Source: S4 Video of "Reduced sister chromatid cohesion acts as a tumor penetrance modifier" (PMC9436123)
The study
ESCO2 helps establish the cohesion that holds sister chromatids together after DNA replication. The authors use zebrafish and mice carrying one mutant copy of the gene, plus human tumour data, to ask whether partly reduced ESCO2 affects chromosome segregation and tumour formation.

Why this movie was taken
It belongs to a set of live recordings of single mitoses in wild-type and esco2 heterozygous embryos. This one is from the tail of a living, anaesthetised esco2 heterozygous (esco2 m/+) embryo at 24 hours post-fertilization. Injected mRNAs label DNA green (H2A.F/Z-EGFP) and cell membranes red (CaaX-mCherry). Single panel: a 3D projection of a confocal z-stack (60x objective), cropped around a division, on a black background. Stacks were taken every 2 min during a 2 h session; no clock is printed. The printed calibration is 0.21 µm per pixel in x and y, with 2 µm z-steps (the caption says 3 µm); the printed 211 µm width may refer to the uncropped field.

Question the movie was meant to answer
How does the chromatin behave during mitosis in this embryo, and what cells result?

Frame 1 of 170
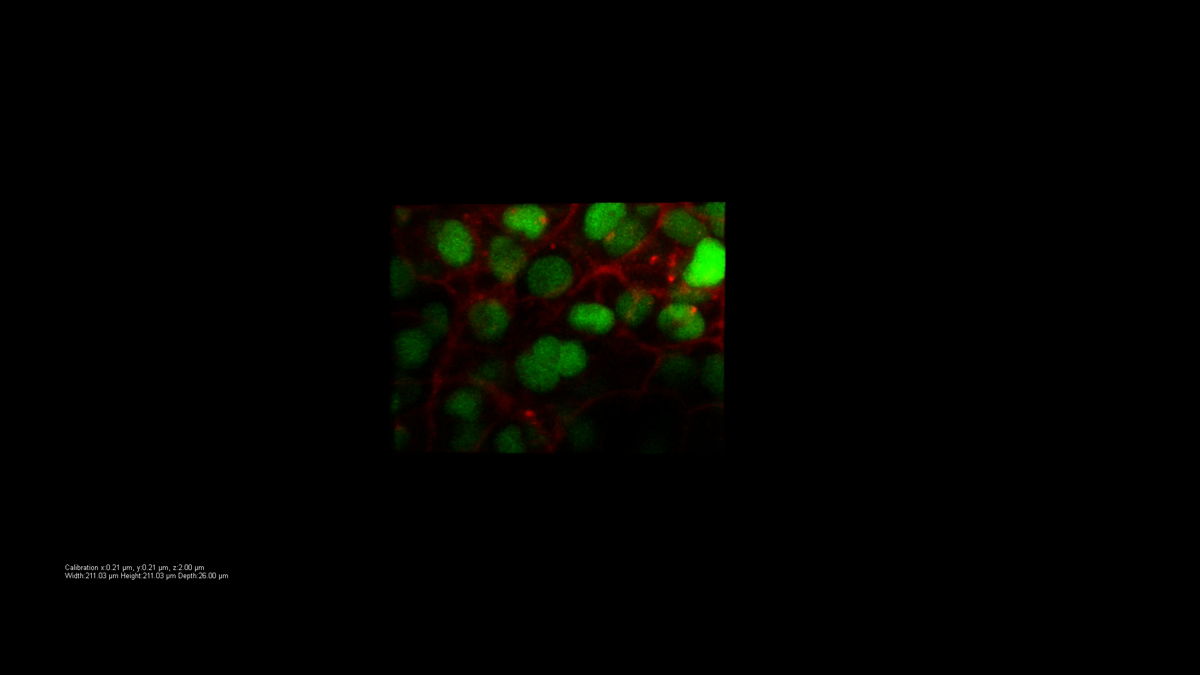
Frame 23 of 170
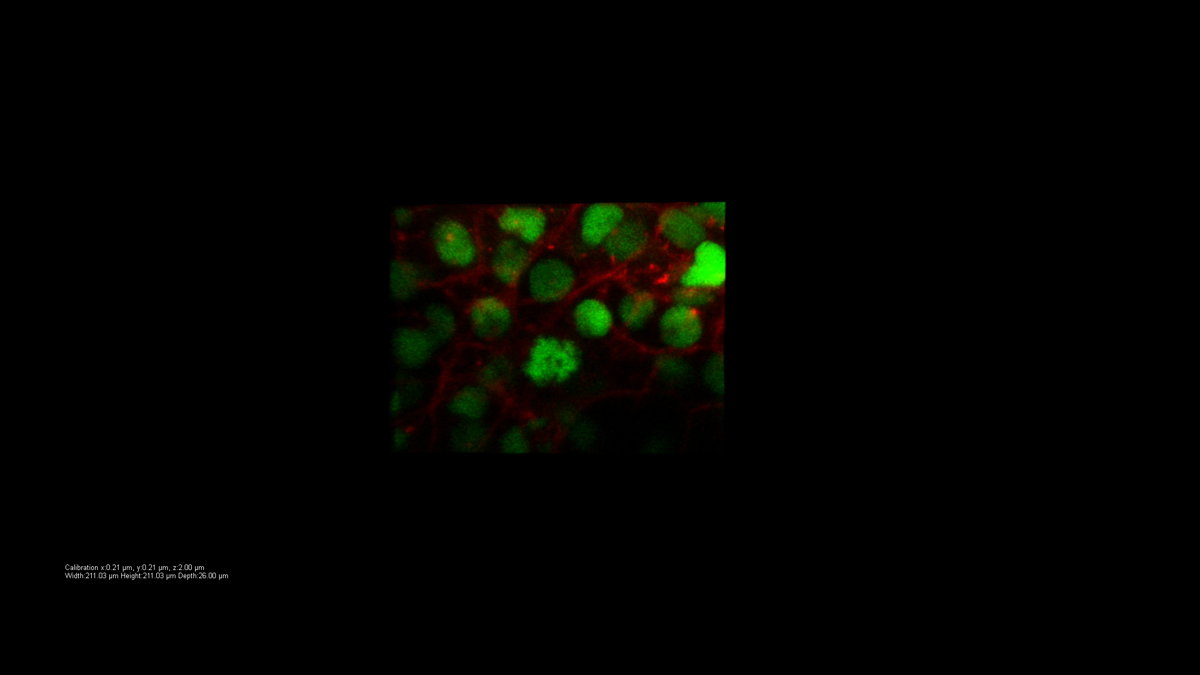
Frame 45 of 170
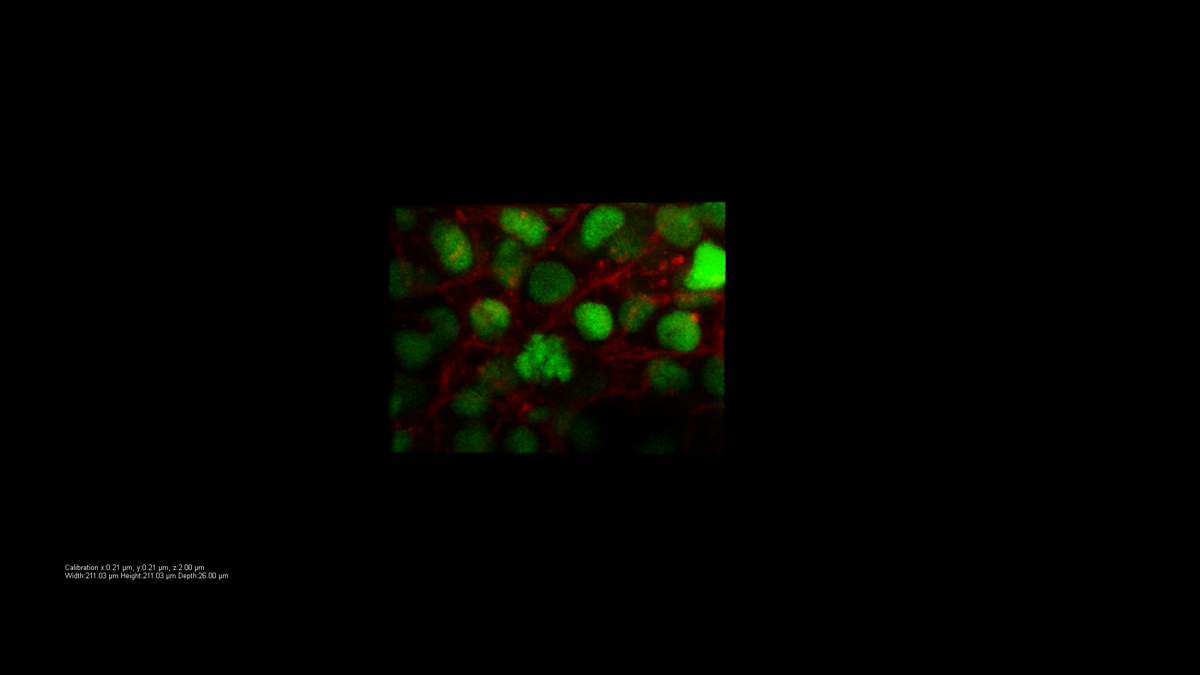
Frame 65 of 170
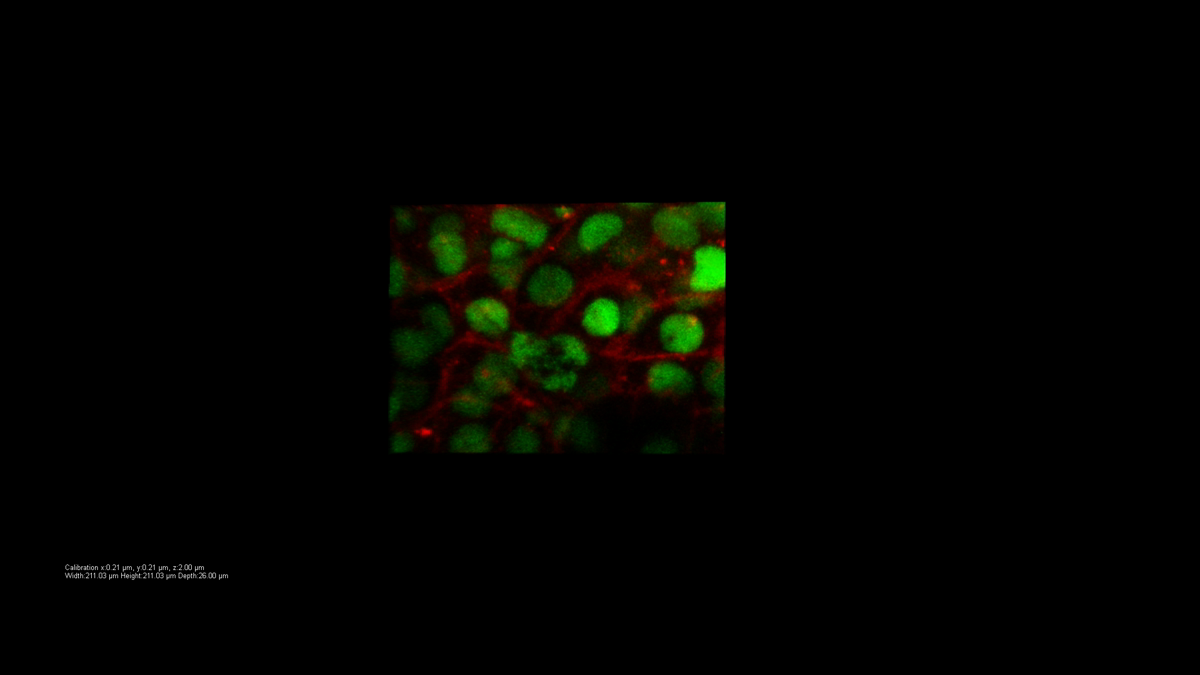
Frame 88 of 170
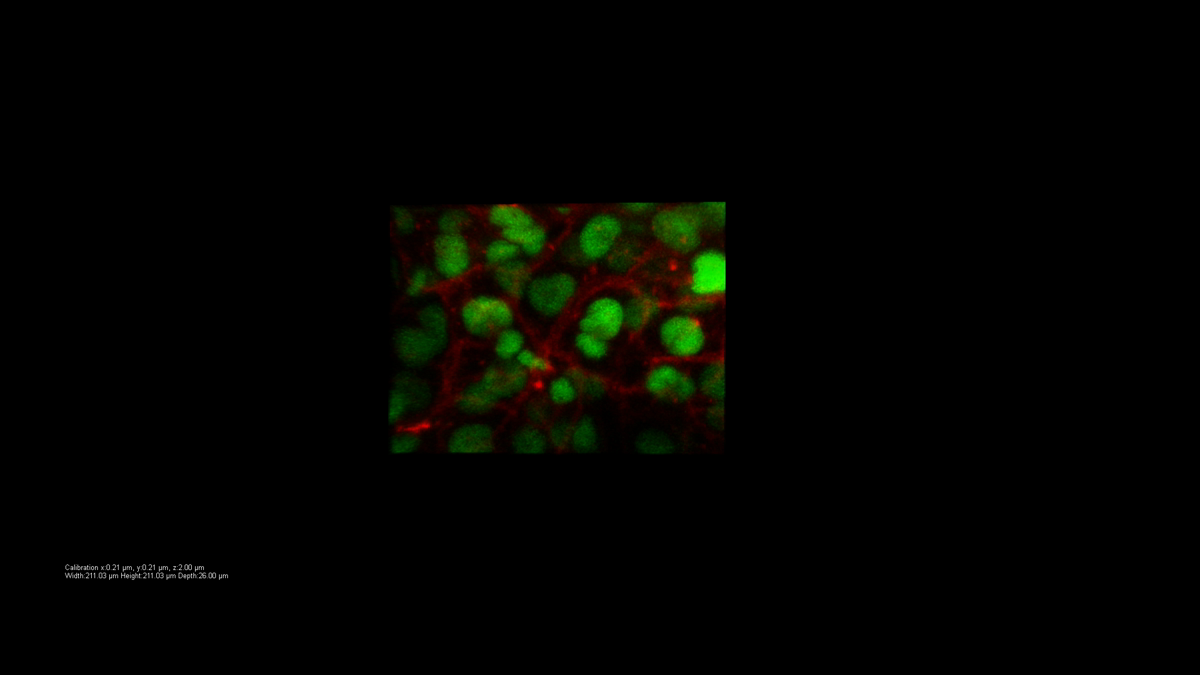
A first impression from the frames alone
The mother nucleus is lobed before mitosis, suggesting a second-generation error. Frames: three touching H2A.F/Z lobes, one brighter with a sharp edge, cover about twice the area of neighbouring nuclei. They become grainy and condense together into one chromosome mass. Knowledge: cytokinesis failure or fusion leaves extra DNA and centrosomes, and extra centrosomes favour multipolar spindles. Inference: the visible defect may be the second division after an earlier failure, so any ESCO2 effect would act a cycle before the tripolar anaphase. A single lobed nucleus re-formed after poor segregation is the main alternative.

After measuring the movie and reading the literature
Lobed nucleus before a multipolar division
In one fish embryo with one faulty esco2 copy, the one filmed cell that divided its chromosomes more than two ways already had a lobed nucleus, or touching nuclei, beforehand; whether an earlier division had failed could not be tested.

This rests on one cell. Of one multipolar division on film, one came from a lobed mother; of six comparison mothers in five movies, none was notched as deeply, but only one is wild type. Ploidy, centrosomes and the cell's earlier history could not be tested: the movie is a projection without a centrosome marker and starts minutes before mitosis.

The lobing itself is real. Through the first four distinct time points, a bilobed body touches a smaller, brighter one across a sharp edge. The outline notch is 0.10 of the nuclear diameter, against 0.02 to 0.09 elsewhere. An earlier version with another threshold did not separate the movies, because textured nuclei were cut up, so the measure supports the eye rather than replacing it.

The lobes probably lie in one cell. Membrane signal at the junction is as low as inside the nucleus, though a flat membrane could be missed. Both bodies condense together, and no object remains beside the mass. Part of the signal loss at the lobe's old position is movement of the mass.

Two measurements speak against a doubled genome. The nucleus is about 2.2 times its neighbours' area, but a round mother in S6 is too. And the chromosomes first part into three groups, at f65, becoming four at f70. A Y plate and three groups fit three poles; four later masses do not prove four centrosomes. A tetraploid cell can divide with three poles, so the idea survives but gains nothing from the count. A wild-type mother in S1 shows a milder groove, so prophase folding remains open, as do a badly re-formed single nucleus and fusion of neighbours.

The paper reports the division and suggests centrosome duplication defects; its caption reads the irregular nucleus as envelope breakdown. Figure 4A shows it without comment. Figure 4C puts both multipolar divisions in one of ten heterozygous embryos, so something particular to that embryo could be the cause; 2 of 132 against 0 of 73 in wild type is no evidence for genotype (p=0.54). Figure 5 scores micronuclei only.

The nearest paper opened shows homozygous esco2 zebrafish cells failing cytokinesis in 13% of divisions; cultured binucleate cells often divide multipolarly. What is left as new is a lobed mother going into such a division in a heterozygote: one example, cause unknown. Re-scoring the original stacks for lobed or binucleate mothers, blind to outcome, starting with the second multipolar division, would decide whether it deserves more.

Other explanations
1. Single near-diploid nucleus that re-formed lobed after poor segregation one cycle earlier (~25%). For: unequal lobes, ordinary area. Against: does not by itself explain extra poles.
2. Prophase folding, the envelope indented by microtubules or by extra poles already present (~23%). For: the wild-type S1 mother shows a milder internal groove at f35-55; only ~8 min precede condensation. Against: S1's outline stays round (notch 0.03-0.05); S4 is stable over four time points with smooth chromatin at first.
3. Two adjacent cells entering mitosis together and joining (~8%). For: the paper describes a fusion in S6; the bodies differ 1.3-1.5x in brightness, as unequal mRNA inheritance would give. Against: no membrane seen, but one lying flat or obliquely could be missed in projection.
4. Unrelated nucleus above or below (~4%). For: overlapping neighbours also make sharp edges. Against: no object remains beside the mass, though one hidden exactly behind it is not excluded.

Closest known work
PMC4527282 (opened by search terms), nearest: zebrafish esco2, live mitosis at 24 hpf; 13% of 43 homozygous divisions decondense without cytokinesis, all 11 wild-type divisions normal; cites cohesion's role in centrosome duplication. Left as new: a heterozygote, and a lobed mother going into a multipolar division; neither passage found has that link.
PMC3208627 (opened by search terms): drug-made binucleate cultured cells enter mitosis and divide multipolarly (38% in p53-null MEFs, 15% in 3T3). Same logic, in culture, centrosomes stained.
PMC5355243 (abstract only): asbestos, failed cytokinesis, binucleate cells, multipolar divisions.
PMC3102698 (opened): zebrafish Esco2 depletion; no match for multipolar, centrosome, spindle, polyploid, binucleate or lobed.

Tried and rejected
A check crop missed the image. Area as ploidy proxy rejected. Integrated green rejected as DNA content: projection and variable mRNA; the mass rises from 186k to 225k, so it cannot show conservation. Nucleus-relative notch and internal gradient did not discriminate; the fixed-threshold notch did, with thresholds set per movie by hand after a check. My first draft read four masses as four poles; a check shows three groups first, so that was withdrawn. Fisher tests on Fig 4C: both multipolars in embryo #1 p=0.02 (post hoc); any error there p=0.07; multipolar 2/132 heterozygous against 0/73 wild type p=0.54, so no genotype link is shown.

